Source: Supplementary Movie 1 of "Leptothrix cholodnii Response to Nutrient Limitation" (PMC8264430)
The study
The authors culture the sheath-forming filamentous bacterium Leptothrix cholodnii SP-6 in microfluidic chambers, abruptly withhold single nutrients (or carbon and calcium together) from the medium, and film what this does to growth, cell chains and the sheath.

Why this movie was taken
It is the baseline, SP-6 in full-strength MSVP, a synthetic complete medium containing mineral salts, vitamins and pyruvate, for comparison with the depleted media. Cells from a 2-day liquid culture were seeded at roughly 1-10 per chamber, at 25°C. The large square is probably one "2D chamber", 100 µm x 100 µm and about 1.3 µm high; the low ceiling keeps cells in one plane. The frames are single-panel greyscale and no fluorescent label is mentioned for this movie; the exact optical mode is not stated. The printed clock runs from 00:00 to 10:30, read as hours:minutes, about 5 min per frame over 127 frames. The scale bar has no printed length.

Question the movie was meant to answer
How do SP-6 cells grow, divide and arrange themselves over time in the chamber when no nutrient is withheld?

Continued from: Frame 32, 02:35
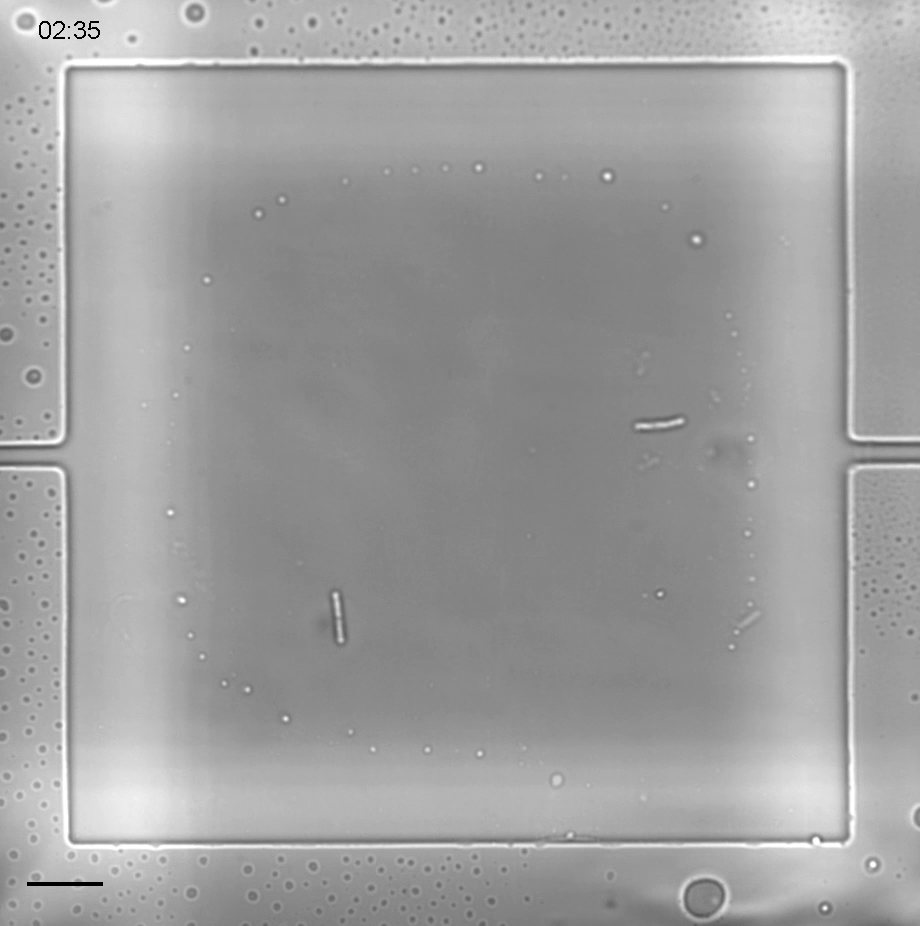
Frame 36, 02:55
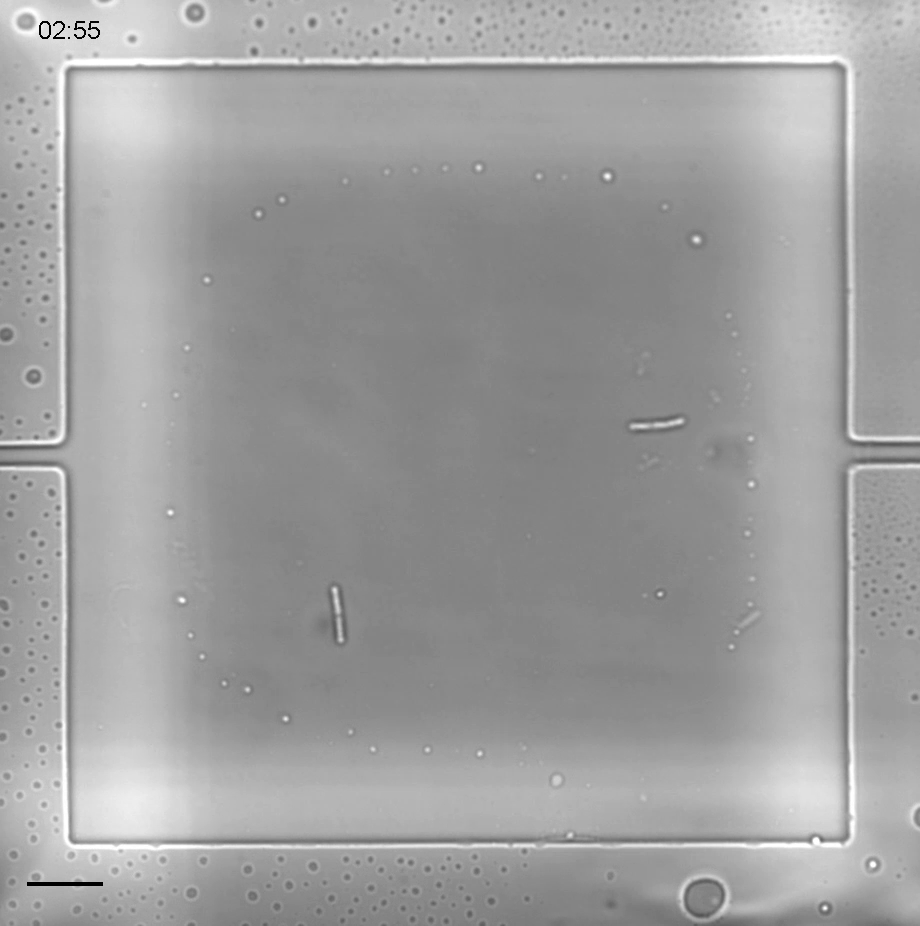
The formerly free founder is growing as a joined pair, or a nearly divided cell, rather than splitting into separate rods. Its midcell gap persists through all 20 min, strengthening the septum reading, while the two halves stay in line and touching. The lower pole holds still, the upper pole advances about 0.7 µm, and the gap shifts upward by roughly half as much. That is what growth in both halves would produce when one end is anchored, and it argues against extension from the upper tip alone. Staying joined is the first step toward a chain, though whether incomplete wall splitting or secreted fibrils hold the halves cannot be seen.

The channel-side rod also gains about 0.7 µm, again at its inner pole. Both cells are near 7 µm and lengthened about 11%, implying doubling in roughly 2–2.5 h, so any early lag has probably ended. The channel-side rod's faint notch stays about two-fifths of the way from its inner pole as the cell grows, as a young septum would, but is not yet sharp. The faint third rod remains unchanged.

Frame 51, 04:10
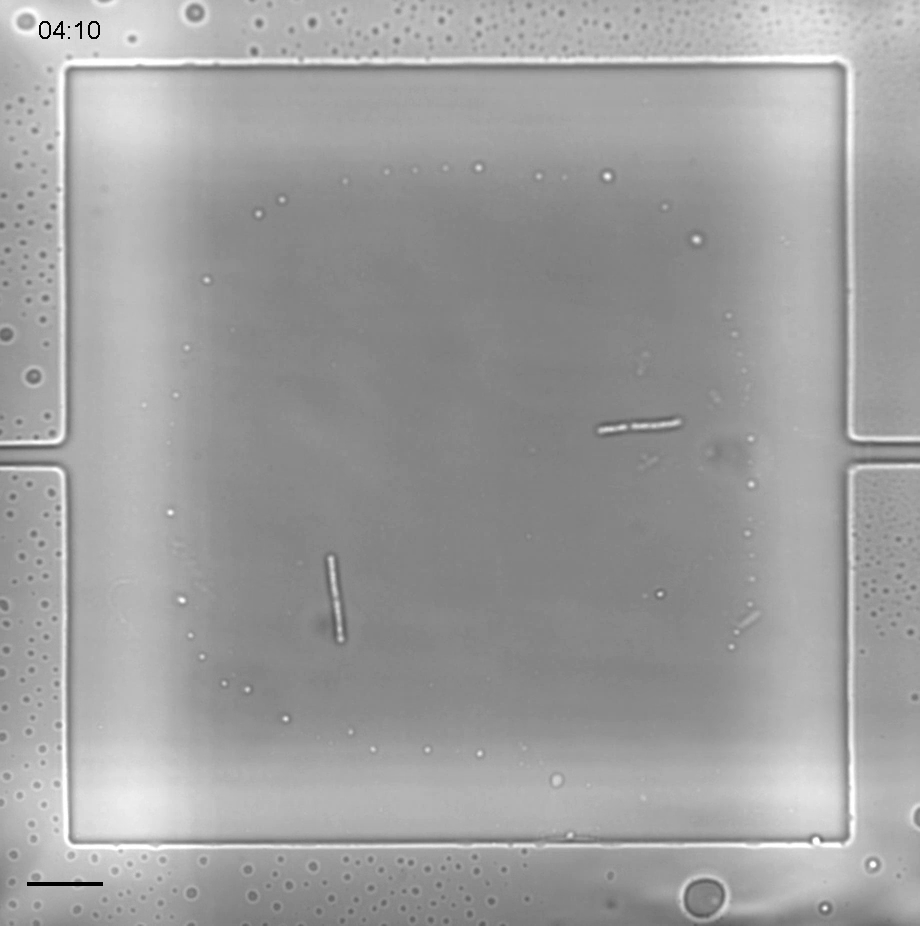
Both active founders are growing as joined chains rather than releasing daughters. Each lengthens by about half, from about 7 to 11 µm in 75 min. This doubling time of about 2 h is the fastest so far, so the early lag is over and nutrients do not seem limiting. Growth adds more per minute later on, as expected when wall is laid down along the whole chain.

The formerly free founder keeps its lower pole fixed while the upper advances about 4 µm. Its midline gap stays exactly halfway along, so both halves grow at the same rate, and fainter notches begin near the quarter points, where each daughter would divide next. The rod stays straight and the halves remain joined, perhaps by incomplete wall splitting or secreted fibrils.

In the channel-side founder, the earlier notch is now a sharp, persistent gap, probably a septum. It lies off-centre, nearer the inner pole, so the daughters may be unequal, or the longer outer part may hide another septum. The inner pole advances about 4 µm, but the outer pole also slips inward about half a micrometre along the cell's own line, so the hold there is looser than it first appeared.

The faint rod remains unchanged.

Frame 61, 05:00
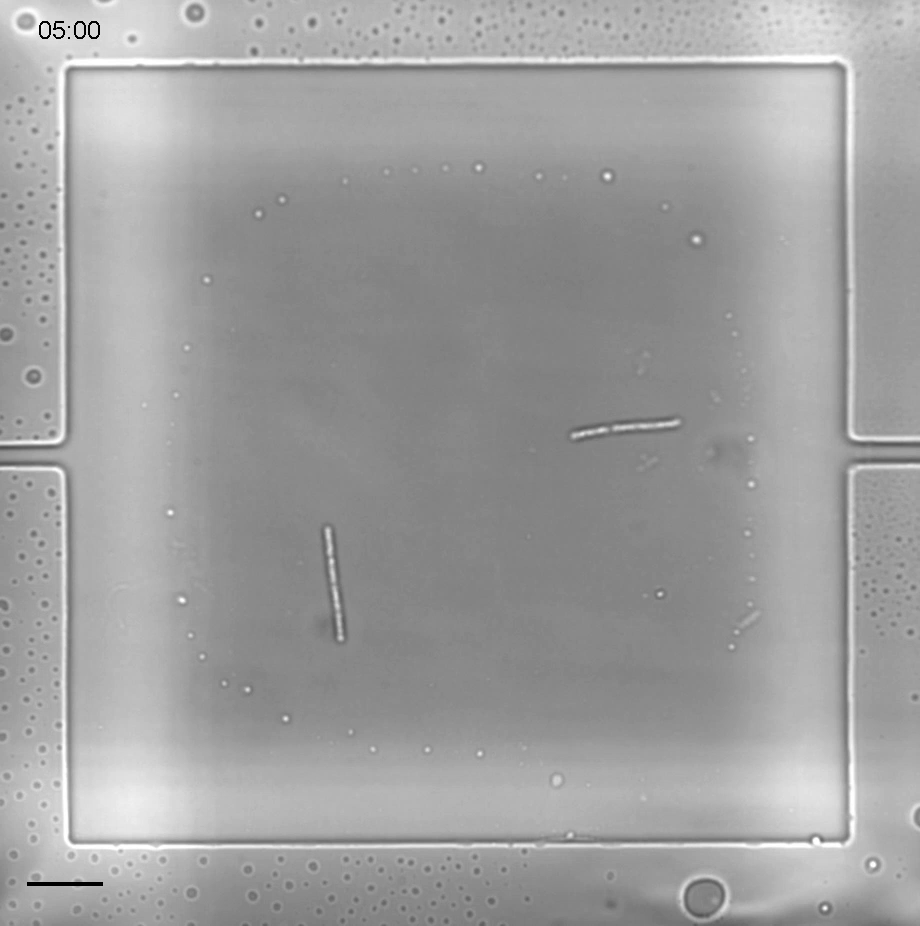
Both active founders keep growing as intact chains, each lengthening by about a third in 50 min, from roughly 11 to 14 µm. That is a doubling in about 2 h, so growth is still close to exponential, with no sign that nutrients are running short.

The chain from the formerly free founder is entering its second round of division. Besides the central gap, a clear gap now lies a quarter of the way from the upper pole and a fainter one three-quarters along, as expected if each daughter divides at its own middle. The lower pole stays fixed while the upper advances about 3.7 µm.

The channel-side chain shows where it grows. Its outer pole stays put, the off-centre septum is carried inward about 2.5 µm, and the inner pole advances about 3.5 µm. The segments on either side lengthen by roughly a quarter and a third, so wall is added throughout the chain rather than at its tip. The outer segment remains nearly twice as long as the inner one, so it probably contains another division site. The septum's travel means that most of this chain slides over the surface and only the outer end is firmly held. No daughters leave either chain, and the faint rod is unchanged.

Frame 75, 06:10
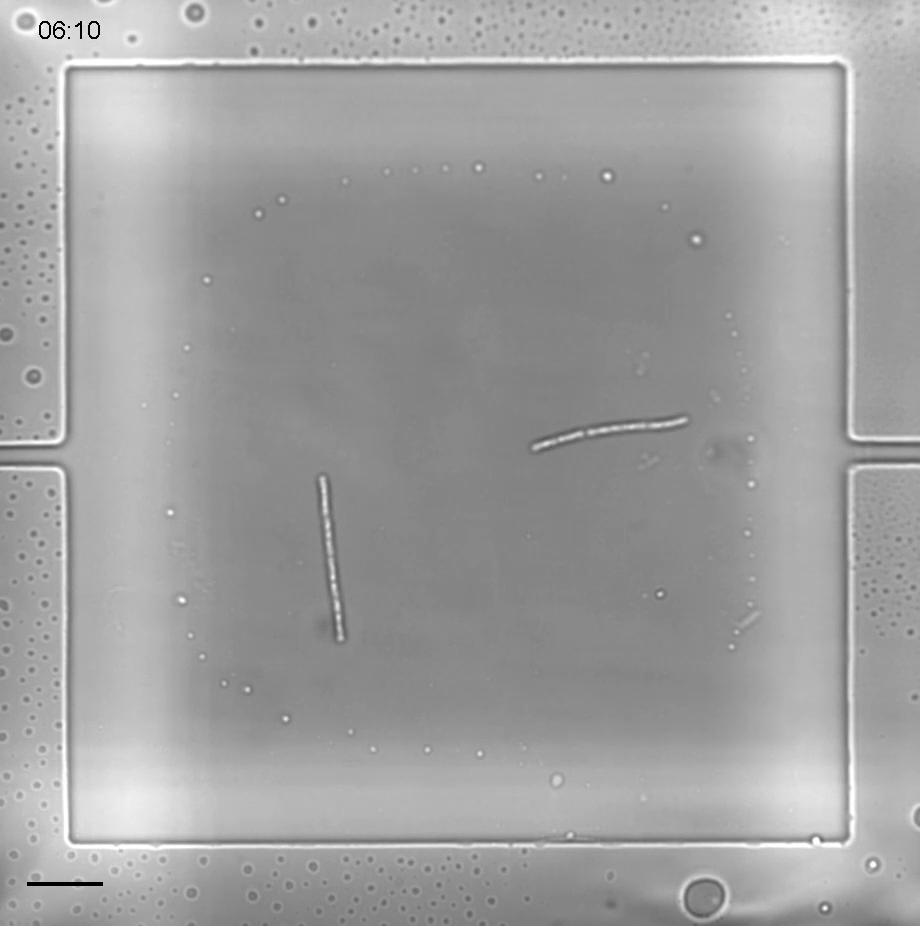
Both active chains keep elongating without shedding daughters. Each grows from about 14 to 20–21 µm in 70 min, a doubling in roughly 2.2 h. That is slightly slower than the 2.0 h of the previous two hours and is shared by both chains, though the difference is still small.

The chain with the fixed lower pole has now divided into quarters: sharp gaps lie at one-quarter, one-half and three-quarters of its length, leaving cells or cell pairs of about 5 µm. It stays nearly straight while its upper pole advances about 6.5 µm.

In the channel-side chain, the long outer segment shows a second gap and slight bend, probably the hidden division site suspected earlier. Its outer pole creeps about 0.5 µm toward the channel from about 05:10 and roughly another 0.6 µm around 05:50–06:00, while the inner pole advances about 5 µm. Either that end slipped free, or the chain is held slightly inboard, so growth pushes both ways. The chain looks more arched, but its older part keeps its curve within about 0.1 µm. The arch is therefore not compression buckling: the inner tip steers along a gentle curve and the cells behind follow the same line. Surface contacts, or fibrils laid on the surface, could hold that line. No sheath is resolved, and the faint rod is unchanged.

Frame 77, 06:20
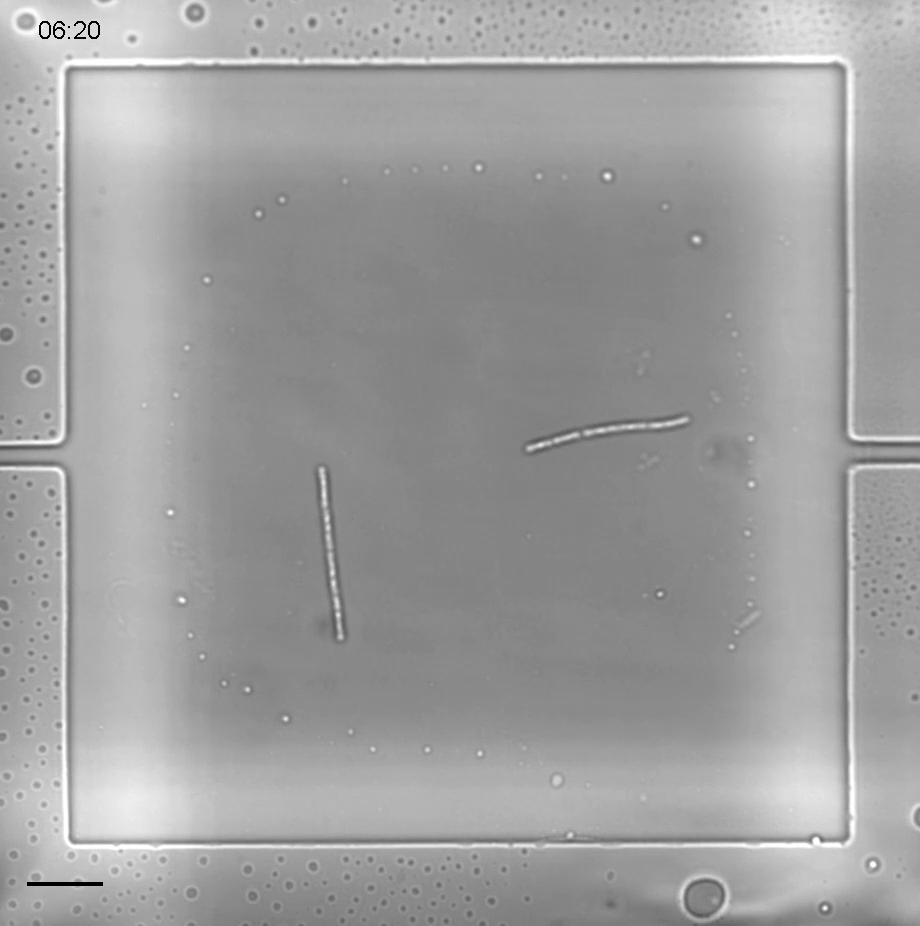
Both active chains continue growing at the established pace with their daughters still joined. Each gains roughly 1 µm in 10 min, about 5%, as a doubling time just over 2 h predicts, so the complete medium still does not appear to limit them.

The channel-side chain now pushes outward at both ends. Its inner pole advances about 0.6–0.7 µm, the older septum is carried the same way by somewhat less, and the outer pole moves perhaps 0.2–0.3 µm toward the channel. If the whole chain lengthens evenly, the point that stays still would lie near the second, younger gap. This favours a hold slightly inboard of the outer end over that end simply having slipped free, though the outer shift is only a pixel or two.

The other chain remains nearly straight and extends almost entirely at its upper pole, so the grip near its lower end persists. No new septum or separation is distinct, and the faint rod is unchanged.

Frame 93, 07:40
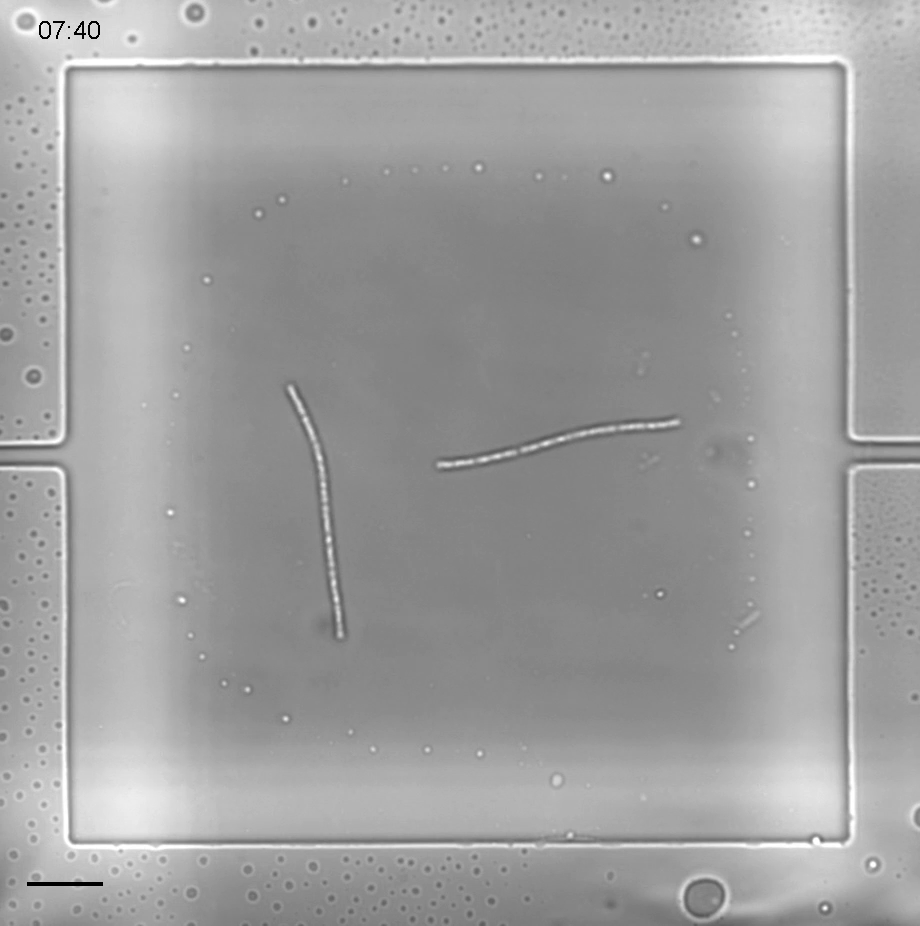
Both active chains keep growing, each from 21–22 to about 32–33 µm in 80 min, a doubling in about 2.3 h. This is a little slower than the 2.0 h of 03:00–05:00, and both chains share the change. No daughters leave.

The channel-side chain advances by stick and slip. Its outer end is drawn inward about 0.8 µm between 06:20 and 06:40, creeps back outward by 07:00, then is drawn in about 1 µm by 07:20, and each time the inner pole jumps ahead. The earlier inboard-hold reading therefore needs revising: its grips are temporary. During these slips the chain moves only along its own line, with no sideways shift, so growth pressure released along the chain is a better explanation than stored bending. Overall, the off-centre septum is carried inward about 8 µm and the inner pole about 11 µm; segments on both sides lengthen by roughly half, confirming growth throughout.

The other chain keeps its lower pole fixed and advances its upper pole about 11 µm, but from about 06:45–07:00 that leading end veers aside. The bend stays in place while newly advanced cells pass through it, suggesting that surface contacts, or a sheath stuck to the surface, resist sideways motion more than sliding. What first deflected the tip is unclear. No sheath is resolved, and the faint rod is unchanged.

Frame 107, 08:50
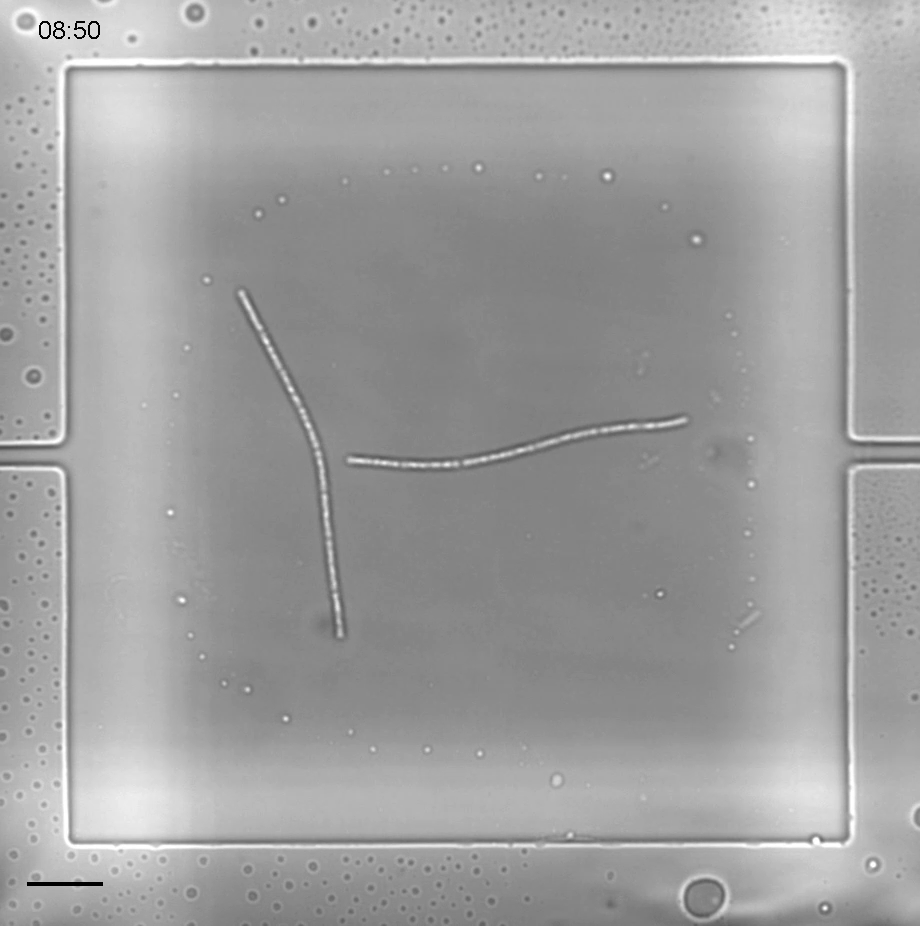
Both active chains keep growing as unbroken filaments, but gradually more slowly. Each lengthens by about 40% in 70 min, from 32–33 to roughly 44–47 µm, a doubling in about 2.4 h compared with 2.0 h around 03:00–05:00. The change is small, but it has built up step by step and in both chains alike, so it is probably real; its cause cannot be seen.

The channel-side chain carries its off-centre septum inward about 7 µm and its inner pole about 11–12 µm, while both flanking segments lengthen by over a third. Its outer end moves roughly 1 µm toward the channel by about 08:05, then stays put. This reversal after the earlier retraction suggests weak contacts that repeatedly yield and re-form as growth builds up compression.

The other chain keeps its lower pole fixed and threads about 14 µm of new length through the same stationary bend, strengthening the guided-sliding reading. The channel-side chain does the same in its own gentle curves: every cell follows the line taken by the tip. The channel-side tip is now 3–4 µm from its neighbour without visible contact, so a collision is likely. The faint rod is unchanged, and no sheath is resolved.

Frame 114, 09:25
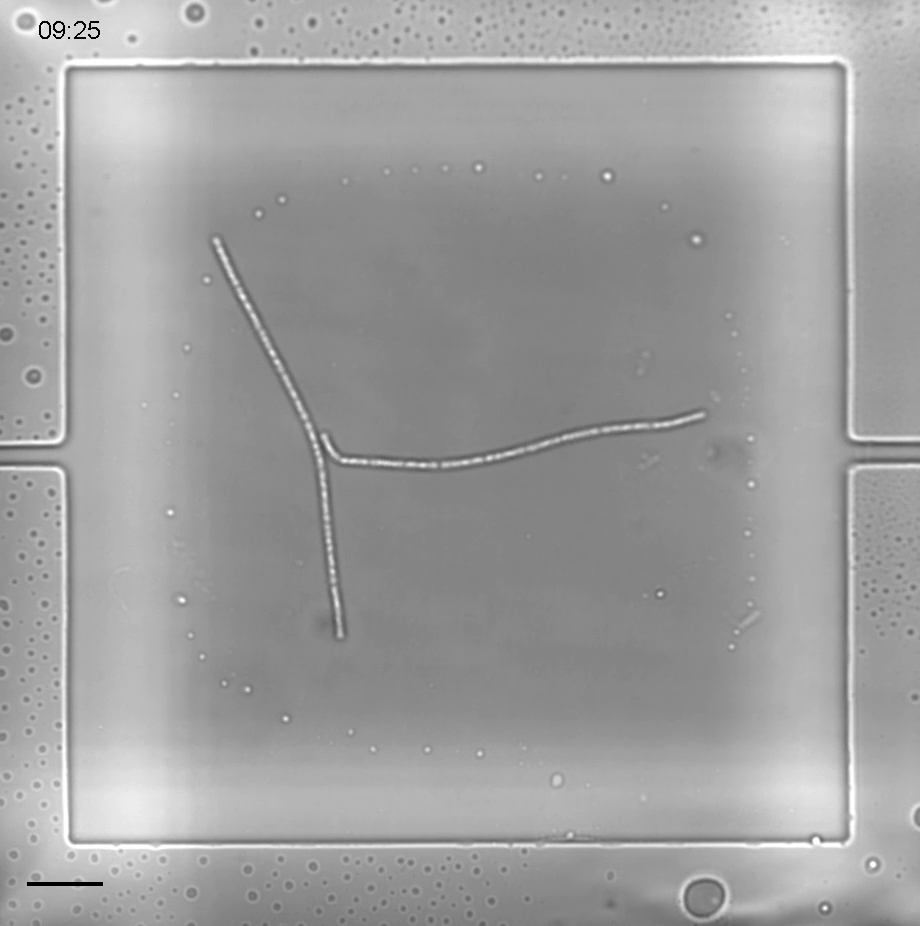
The two filaments have collided, and the channel-side chain folds along its neighbour rather than stopping or breaking. Its inner tip closes the gap at about 09:05; by 09:25 about the last 4 µm, perhaps one cell, has turned sharply and slid along the other chain. The chain survives a steep bend, so cell junctions are flexible and strongly held. The tip follows the more open side of an oblique obstacle, the direction in which its neighbour's cells also move, so geometry and friction could both steer it. This contact does not show sheath fusion.

Contact also pushes the chain backward. The off-centre septum moves inward about 3 µm, while the outer end moves about 2.3 µm toward the channel. Only about 0.5 µm of that precedes contact; the rest comes between 09:05 and 09:20, while the tip is pressed against its neighbour, and it stops once the tip has turned. Blocked growth at the tip is therefore the likely main cause, though not the only one.

The other chain advances its upper pole about 7 µm and is not displaced sideways. Both chains lengthen about 16–17% in 35 min, a doubling in roughly 2.6–2.7 h, so the slowing continues in both. The faint rod is unchanged.

